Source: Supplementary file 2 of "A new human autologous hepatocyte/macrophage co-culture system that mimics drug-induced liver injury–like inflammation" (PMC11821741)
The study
The authors culture primary human hepatocytes from resected liver tissue together with macrophages, at 4 hepatocytes to 1 macrophage, as a test system for drug-induced liver injury. The macrophages are either hepatic macrophages from the same donor (CoC1) or M0 macrophages made from the THP1 cell line with PMA (CoC2).

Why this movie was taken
It is one of a set of time-lapse videos (files 2 to 5) describing the shape and behaviour of cells in the co-cultures, apparently without drug. The caption does not say whether this file is CoC1 or CoC2, or which donor. It is a single grey transmitted-light view with no fluorescent marker, so cell types are not labelled. Yellow circles and thin red and yellow lines are drawn on the image; the lines look like tracks of selected objects, but their meaning is not stated. The first and last frames look quite different, so the file may join more than one field or clip (unsure). About 150 frames; frame interval, total time and scale are not given.

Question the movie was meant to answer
How do the different cells in the co-culture look and behave over time, and do they move?

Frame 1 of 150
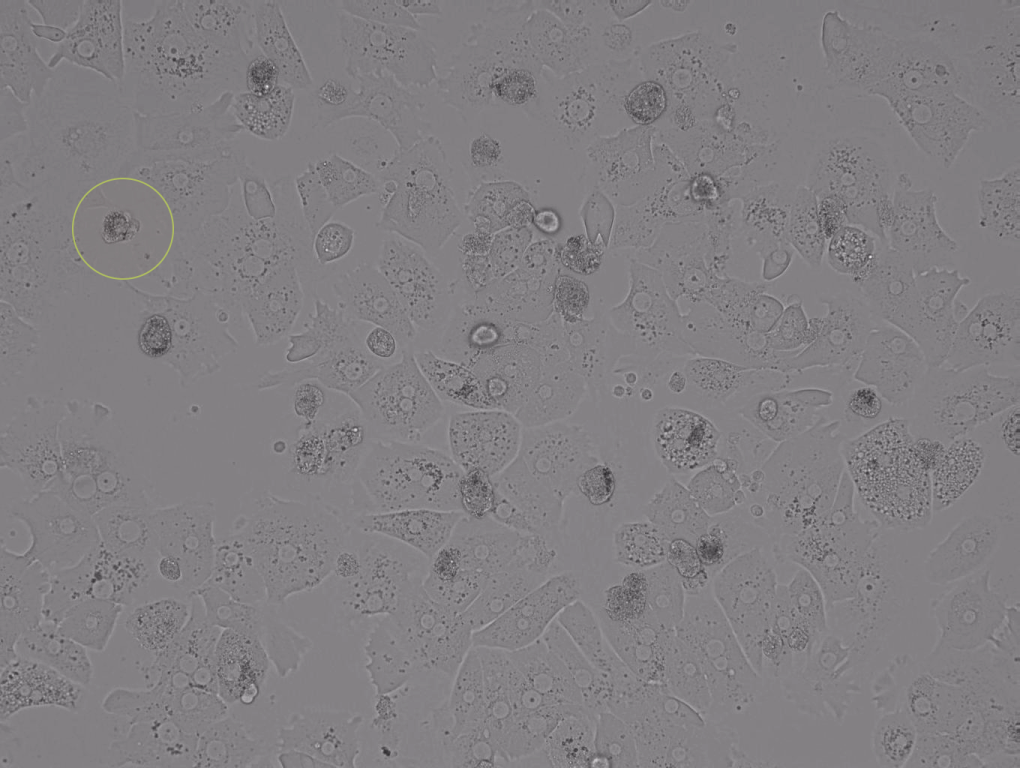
This is a rebuilt piece of liver: human hepatocytes, which metabolise drugs, share a dish with macrophages, which engulf debris and release cytokines that change how hepatocytes cope with toxic compounds. In intact liver, Kupffer cells do this from the sinusoids; here the two types touch directly, with no flow or matrix layers between them. The movie asks how each type looks and whether it moves, apparently without drug.

The hepatocytes have already attached and spread. They are probably the broad, thin, polygonal cells with one or sometimes two round nuclei ringed by granules, likely lipid droplets, lysosomes or pigment. They meet along straight borders in places, but the layer is patchy, with bare gaps and ragged edges, so they have not formed a closed epithelium. A few cells are packed with droplets, which suggests steatosis in the donor liver or stress after isolation.

Compact, dark, granular bodies sit on or between the spread cells, including the circled one. They could be macrophages loaded with ingested material, or hepatocytes that rounded up and are dying; shape alone cannot decide. Smaller smooth, tapered cells are candidates for macrophages or other non-parenchymal cells. Sustained crawling would favour macrophages, whereas hepatocytes should stay largely in place.

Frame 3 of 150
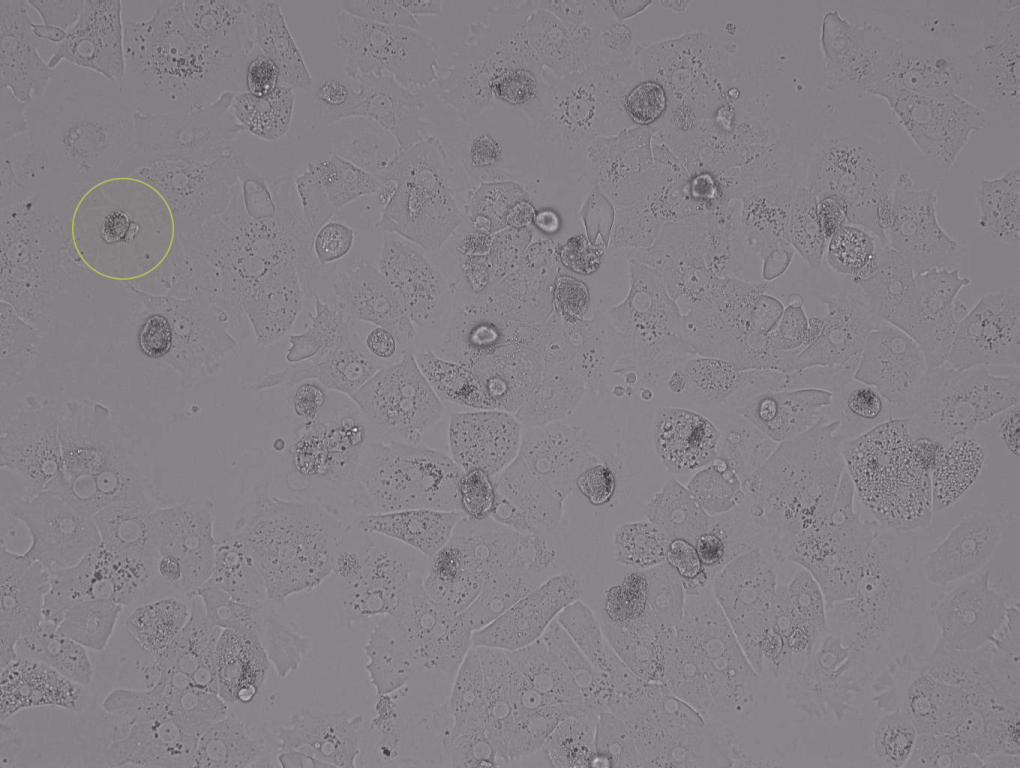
The co-culture as a whole stays put: the broad, spread hepatocytes keep their borders, nuclei and bare gaps, as expected for cells held by focal adhesions and by contacts with their neighbours. Most of the compact granular bodies also stay in place. Some look crisper, but that fits a slight focus change.

The circled cell is the clearest exception. Its granular body shifts only slightly, while the pale, smooth lobe on one side changes shape from a rim hugging the body to a more distinct bulge. The granules stay in the main body, so the lobe is probably organelle-poor cytoplasm pushed out at the cell edge. That could be an actin-driven ruffle of a macrophage starting to probe its surroundings, or a pressure-driven bleb on a stressed or dying cell. This makes inert debris less likely, but it is not yet crawling, so the cell's identity stays open.

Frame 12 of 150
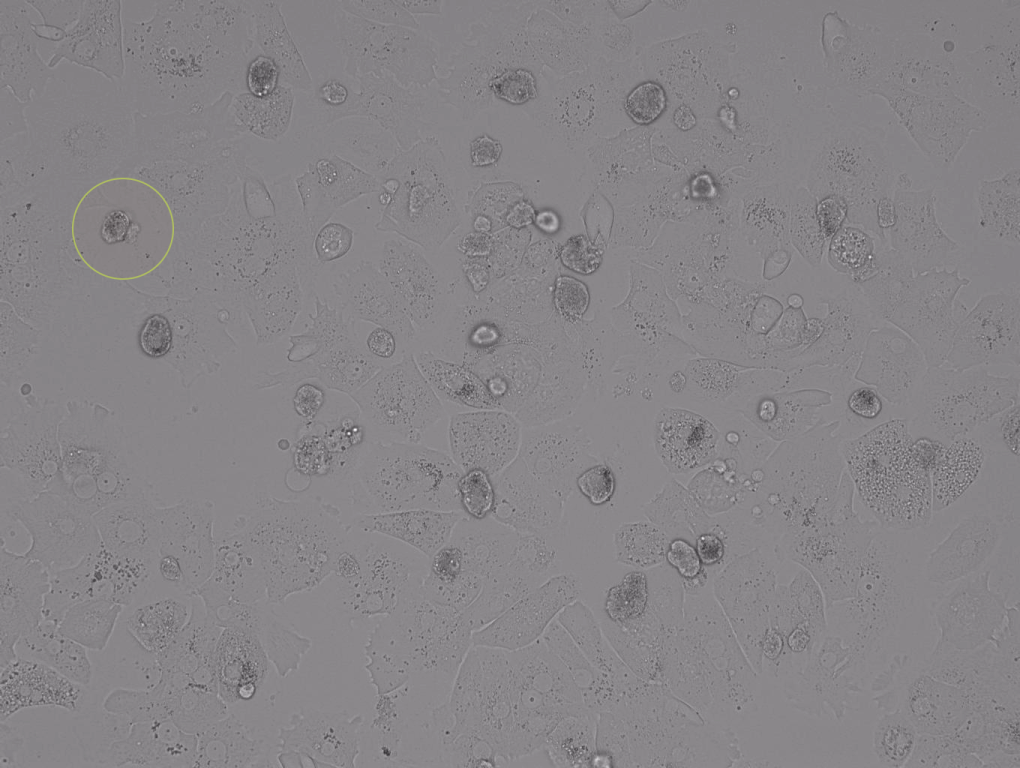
The circled cell keeps remodelling one side of its edge without moving. Its pale lobe changes between a close-fitting rim and a rounder bulge and ends pushed out again, while the granular body holds its place. Repeated reshaping means a live cortex, through either actin ruffling or blebbing driven by actomyosin pressure. The bulge noted earlier was therefore one phase of a fluctuation, not a first step of crawling.

Elsewhere the culture does not visibly change. A spread, rounded cell beside the droplet-packed hepatocyte keeps its outline and its nucleus. The small, smooth globules at and just beyond its margin were already there at the start, faint or dark, and now look brighter in the same places. They are probably vesicles or debris shed earlier, or small attached bodies; no new shedding and no uptake is visible.

The spread hepatocytes stay in place; their fainter borders, and the globules and rounded cells that sharpen, fit a rising focal plane, not retraction or death.

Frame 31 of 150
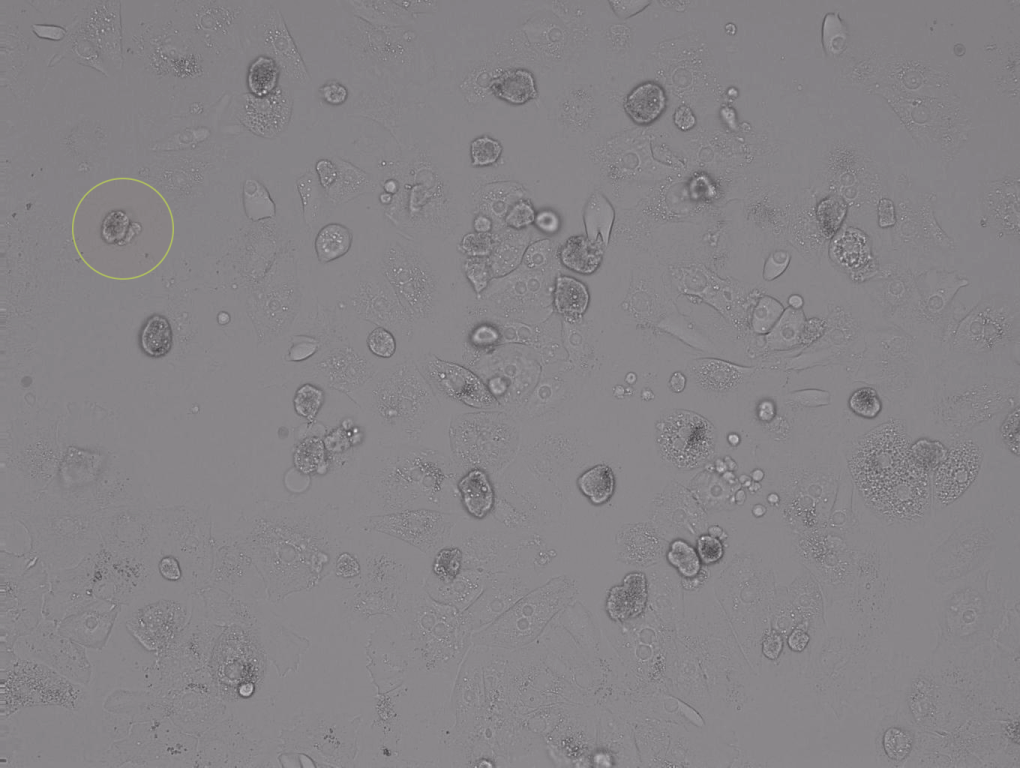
The circled cell is still the most active cell here, yet it does not travel. Its pale lobe first lengthens along one flank, then broadens and begins to wrap around the base of the granular body, which stays put. A lobe that moves along the cell edge fits travelling ruffles or a series of blebs, so this is edge activity without migration, and it does not separate a macrophage from a stressed hepatocyte.

The rounded cell beside the droplet-packed hepatocyte is not falling apart: its outline is still traceable, its nucleus is now clearer, and the globules around it keep the arrangement they had at the start. They only turn from faint or dark to bright. A separate group of isolated globules in a gap changes contrast in the same way without moving, so focus explains it. Their origin is unknown, and no macrophage visibly clears them.

A dark, granular cell in a touching pair shows a pale bulge beside a few granules that were there before. It is probably a bleb or ruffle, though the focus change also makes it easier to see.

The spread hepatocytes keep their positions. Their fading borders, and granules turning from dark to bright, come from refocusing, not detachment or new lipid.

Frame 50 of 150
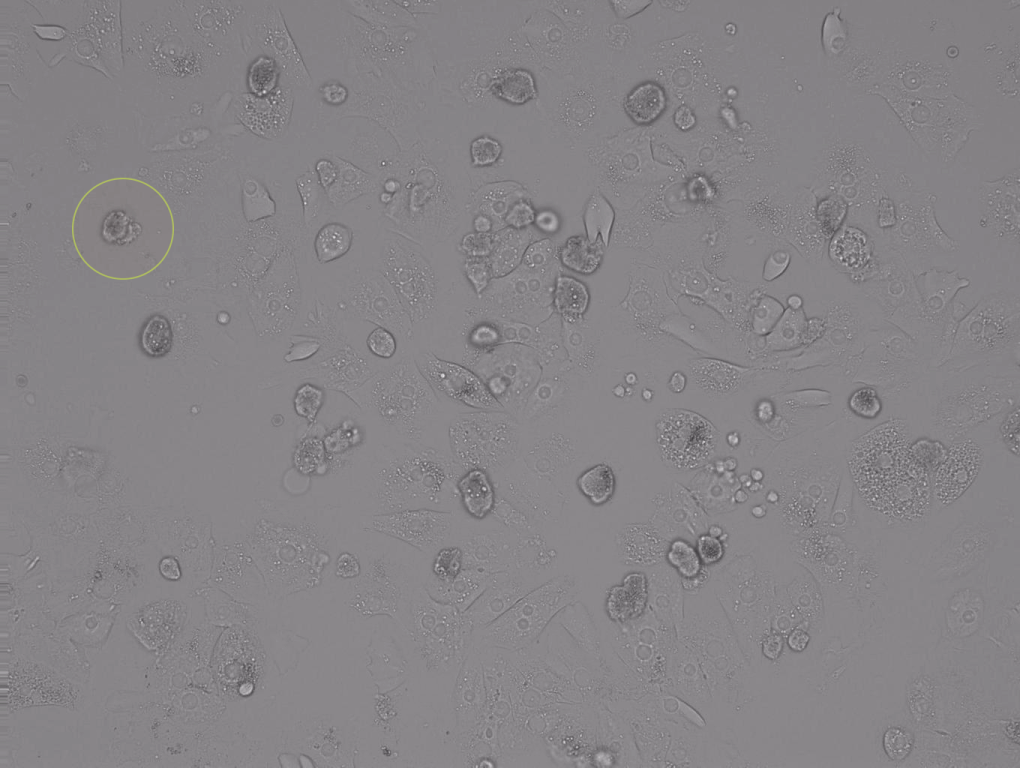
The co-culture is largely in a holding state: its cells work at their edges but do not migrate. The circled cell spreads its pale lobe further around the base of a stationary body, puts out pointed tips there, and ends with a fringe of small bumps along the flank and base. This is protrusion and retraction at shifting points of the cortex, which could still be ruffling or blebbing. The activity never becomes polarised in one direction, which crawling would need.

The rounded cell beside the droplet-packed hepatocyte keeps its nucleus, and the globules around it keep the same arrangement, so they are stable bodies attached to the cell or the dish. No macrophage visibly clears them. A couple of smooth discs drift through the bare gaps, passively as far as the frames show.

The hepatocytes stay in the same places. Nuclear outlines and bright granules are clearer because focus has moved further in the same direction as before, not because the cells changed or the plane returned to the dish.

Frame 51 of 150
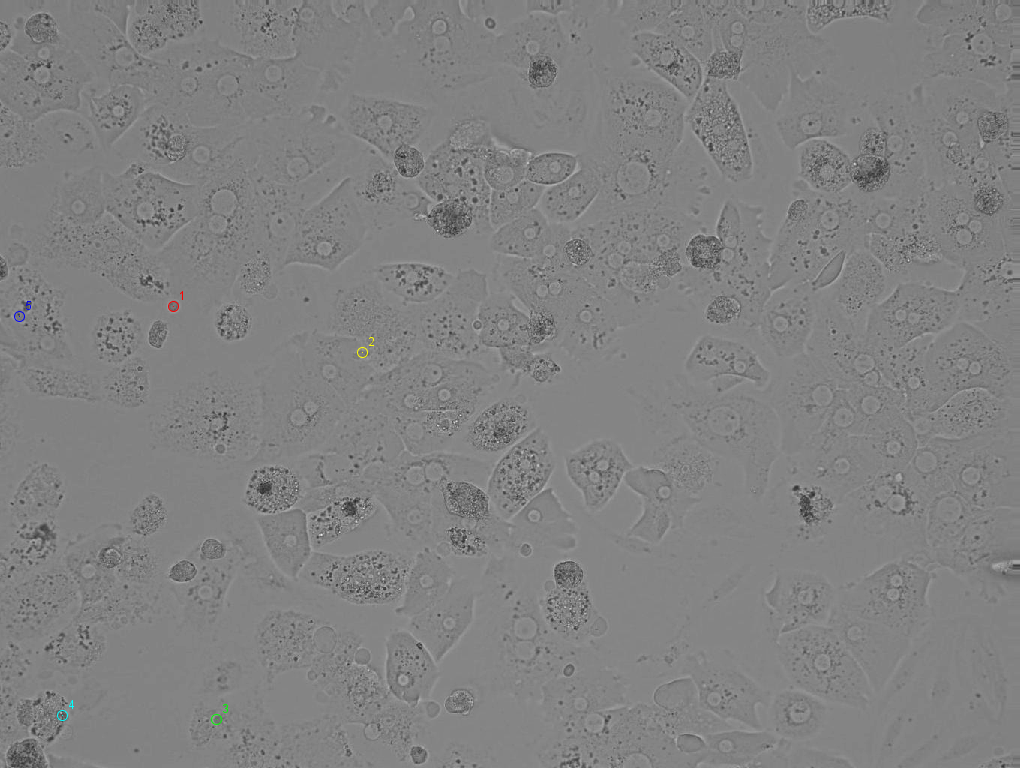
The movie has moved to a different co-culture field or clip, so none of this change is a cell response, and the later behaviour of the circled cell stays unknown.

Here the hepatocytes form a more continuous, though still incomplete, sheet. Many are broad and polygonal, with one or two round nuclei, and they meet along shared borders. Wide contacts probably let cadherin junctions anchor them and support hepatocyte polarity. Cells facing gaps have notched or scalloped margins, which could be advancing lamellipodia or edges pulling back between adhesions. Granule load varies sharply between neighbours, probably reflecting different lipid, lysosome or pigment content, although focus affects how dark granules look.

Compact granular cells again sit on or beside the sheet and could be macrophages or rounded, dying hepatocytes. Numbered circles mark five small targets. Two of them, one in a bare gap and one beside a thin spread cell, enclose smooth, round bodies more than half as wide as a hepatocyte nucleus. That is too large for an ordinary lysosome or endosome, so they may be small cells or cell fragments; the others could be small cells or large granules. No motion can be judged yet.

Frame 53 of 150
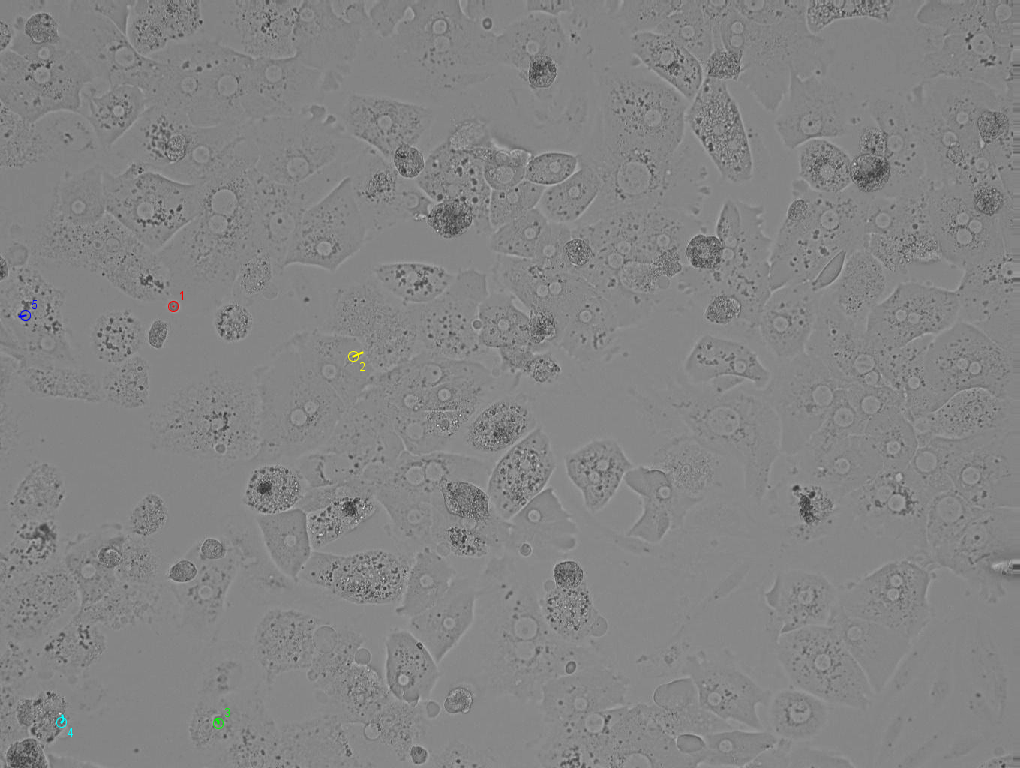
The hepatocytes hold their places while small bodies move in, on or under them. Nuclei, shared borders and the compact granular cells stay fixed, but four of the five marked targets shift. The one over a thin, spread hepatocyte goes furthest, about two-thirds of a nuclear diameter, in two similar steps along one line toward the nearest nucleus. A fine streak lies just ahead of its marker, in the direction of travel. The other moving targets go about half a nuclear diameter or less and in different directions, and the round body in the bare gap does not move, so stage drift cannot explain the tracks.

A fine process reaching forward would fit a small, thin cell crawling over or beneath the hepatocyte. A large organelle pulled inward along microtubules by dynein remains possible, and two steps cannot exclude random jostling. Either way the hepatocytes themselves do not migrate.

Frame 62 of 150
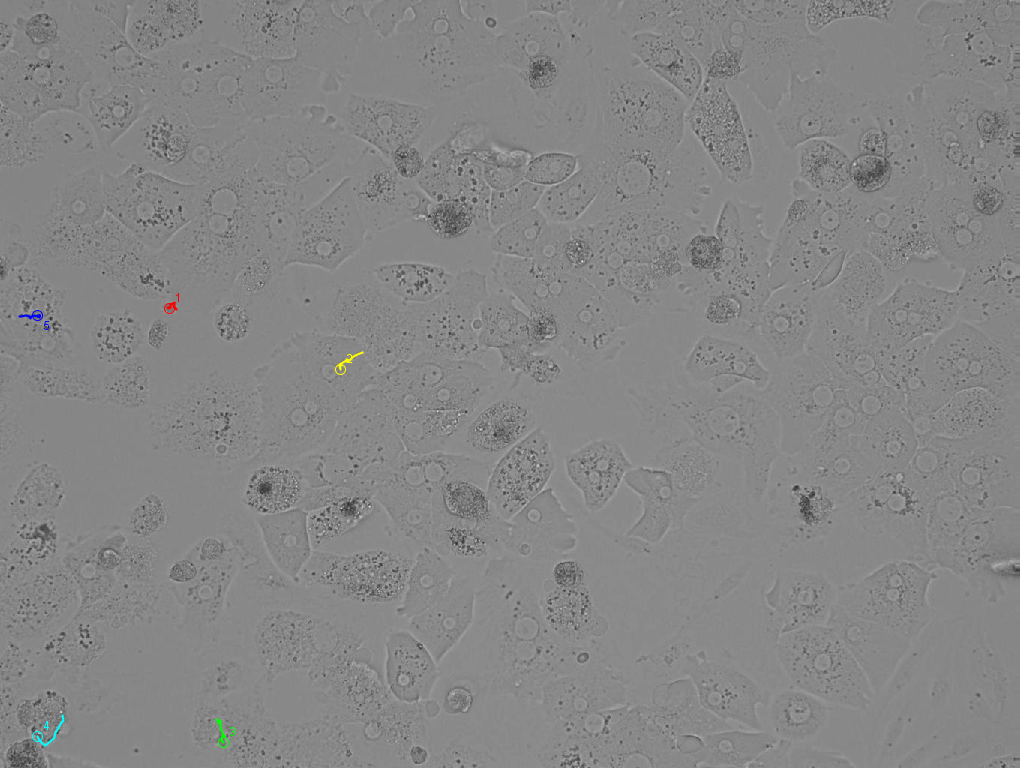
The hepatocytes stay put while small bodies travel among them, and the one in the bare gap now looks alive. It is not immobile, as I said earlier: it drifts out and back with little net progress, and as it does so its round body turns into a wedge, with the broad end shifting sides before it rounds up again. Debris jostled by Brownian motion would keep its shape, so a small cell pushing out a protrusion and probing around itself is the better reading.

The target over the thin hepatocyte advances along nearly the same line, pausing and then moving again, before turning slightly beside the nucleus. A small crawling cell or an organelle carried inward by dynein would both give this stop-and-go run. The target in the granule-rich cell also advances along one line in uneven steps, and the two lowermost targets now travel too.

One of those goes furthest, following the rim of a compact granular body that holds its place. It could be a small cell moving along that surface or a granule beneath the cortex, so this does not show uptake.

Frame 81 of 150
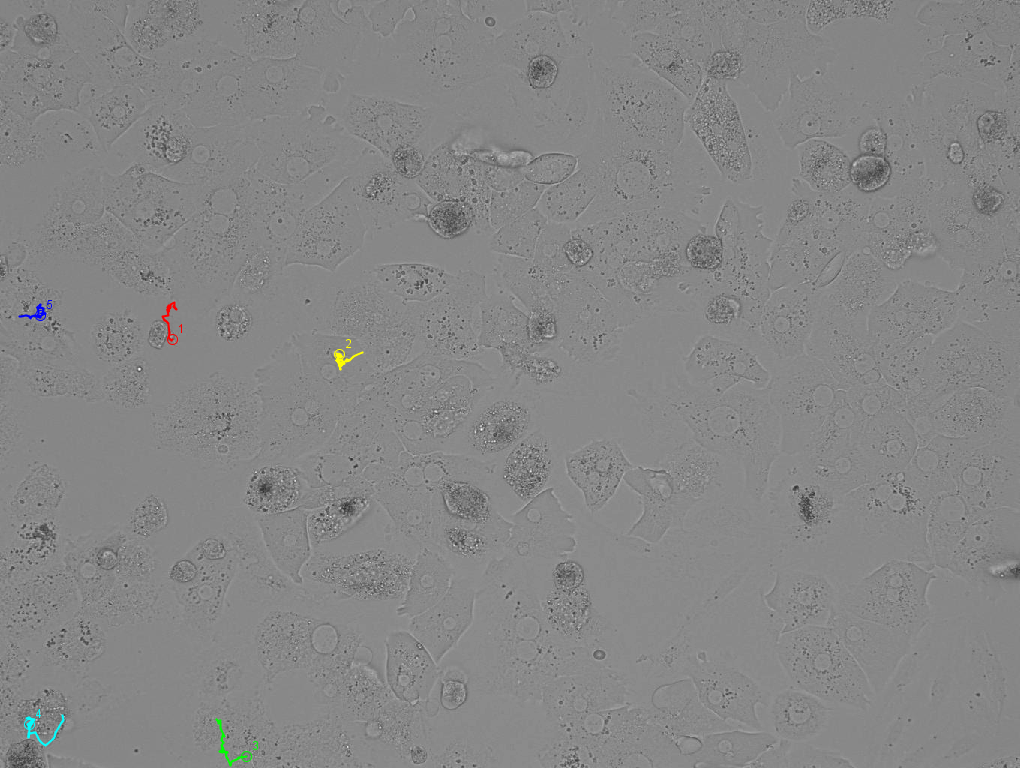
The small body from the bare gap now makes a directed move. It first hovers, then travels about two nuclear diameters along the flank of the small granular cell, which stays put, and ends as a compact body against that flank. With its earlier change of shape, this fits a small crawling cell that uses a neighbour's edge as a guide. One of the lowermost targets also keeps going, turning sharply along its way.

Over the thin hepatocyte, the inward run has ended. The target turns back slightly and hovers beside the nucleus, where a bright, irregular body about as wide as the marker becomes visible. A body this large fits a small cell or a ruffle lingering there better than a single organelle. The target in the granule-rich cell also becomes confined, as does the one that had followed the compact granular body.

Near the middle of the sheet, an elongated, granule-packed cell, probably a hepatocyte, pulls in its margins and becomes shorter and more compact within about five frames. Lost adhesion with actomyosin contraction would explain this, possibly from stress, but it does not establish death. Most other hepatocytes keep their places; fainter borders reflect focus.

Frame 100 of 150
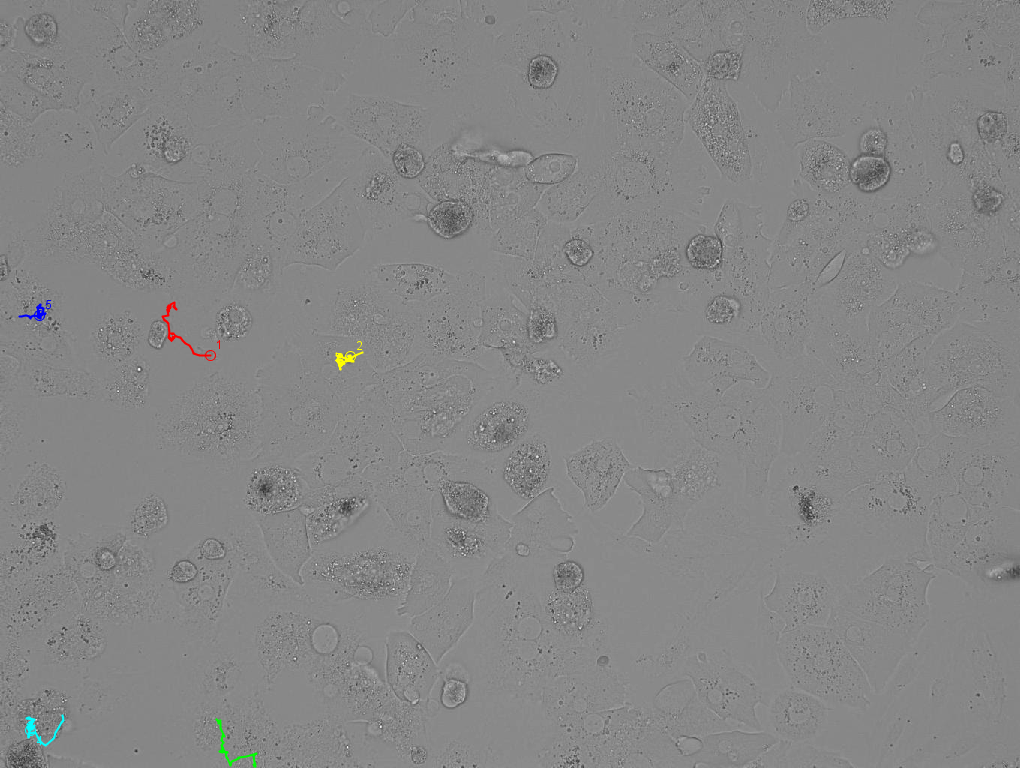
The small body from the gap now shows the clearest locomotion in this field. It lingers against the small granular cell as a bright body that changes shape, then leaves and its marker crosses bare substrate in a fairly steady run of nearly three nuclear diameters, longer than that cell. The granular cell stays behind, so a granule inside it or on its surface cannot explain the run. A small amoeboid cell, such as a macrophage or another non-parenchymal cell, could pause and then crawl like this. Its outline grows faint during the run, so its type cannot be read, and a tracking slip remains possible.

The target over the thin hepatocyte slips partway back along its inward path, then hovers near the nucleus, as a small cell searching locally would, or an organelle switching motors. The target at the sheet's far edge stays confined, and so does the one beside the large granular body. The other lowermost target leaves the field of view.

The cell that shortened earlier remains compact without visibly fragmenting. Hepatocytes hold position; their faded borders again reflect focus.

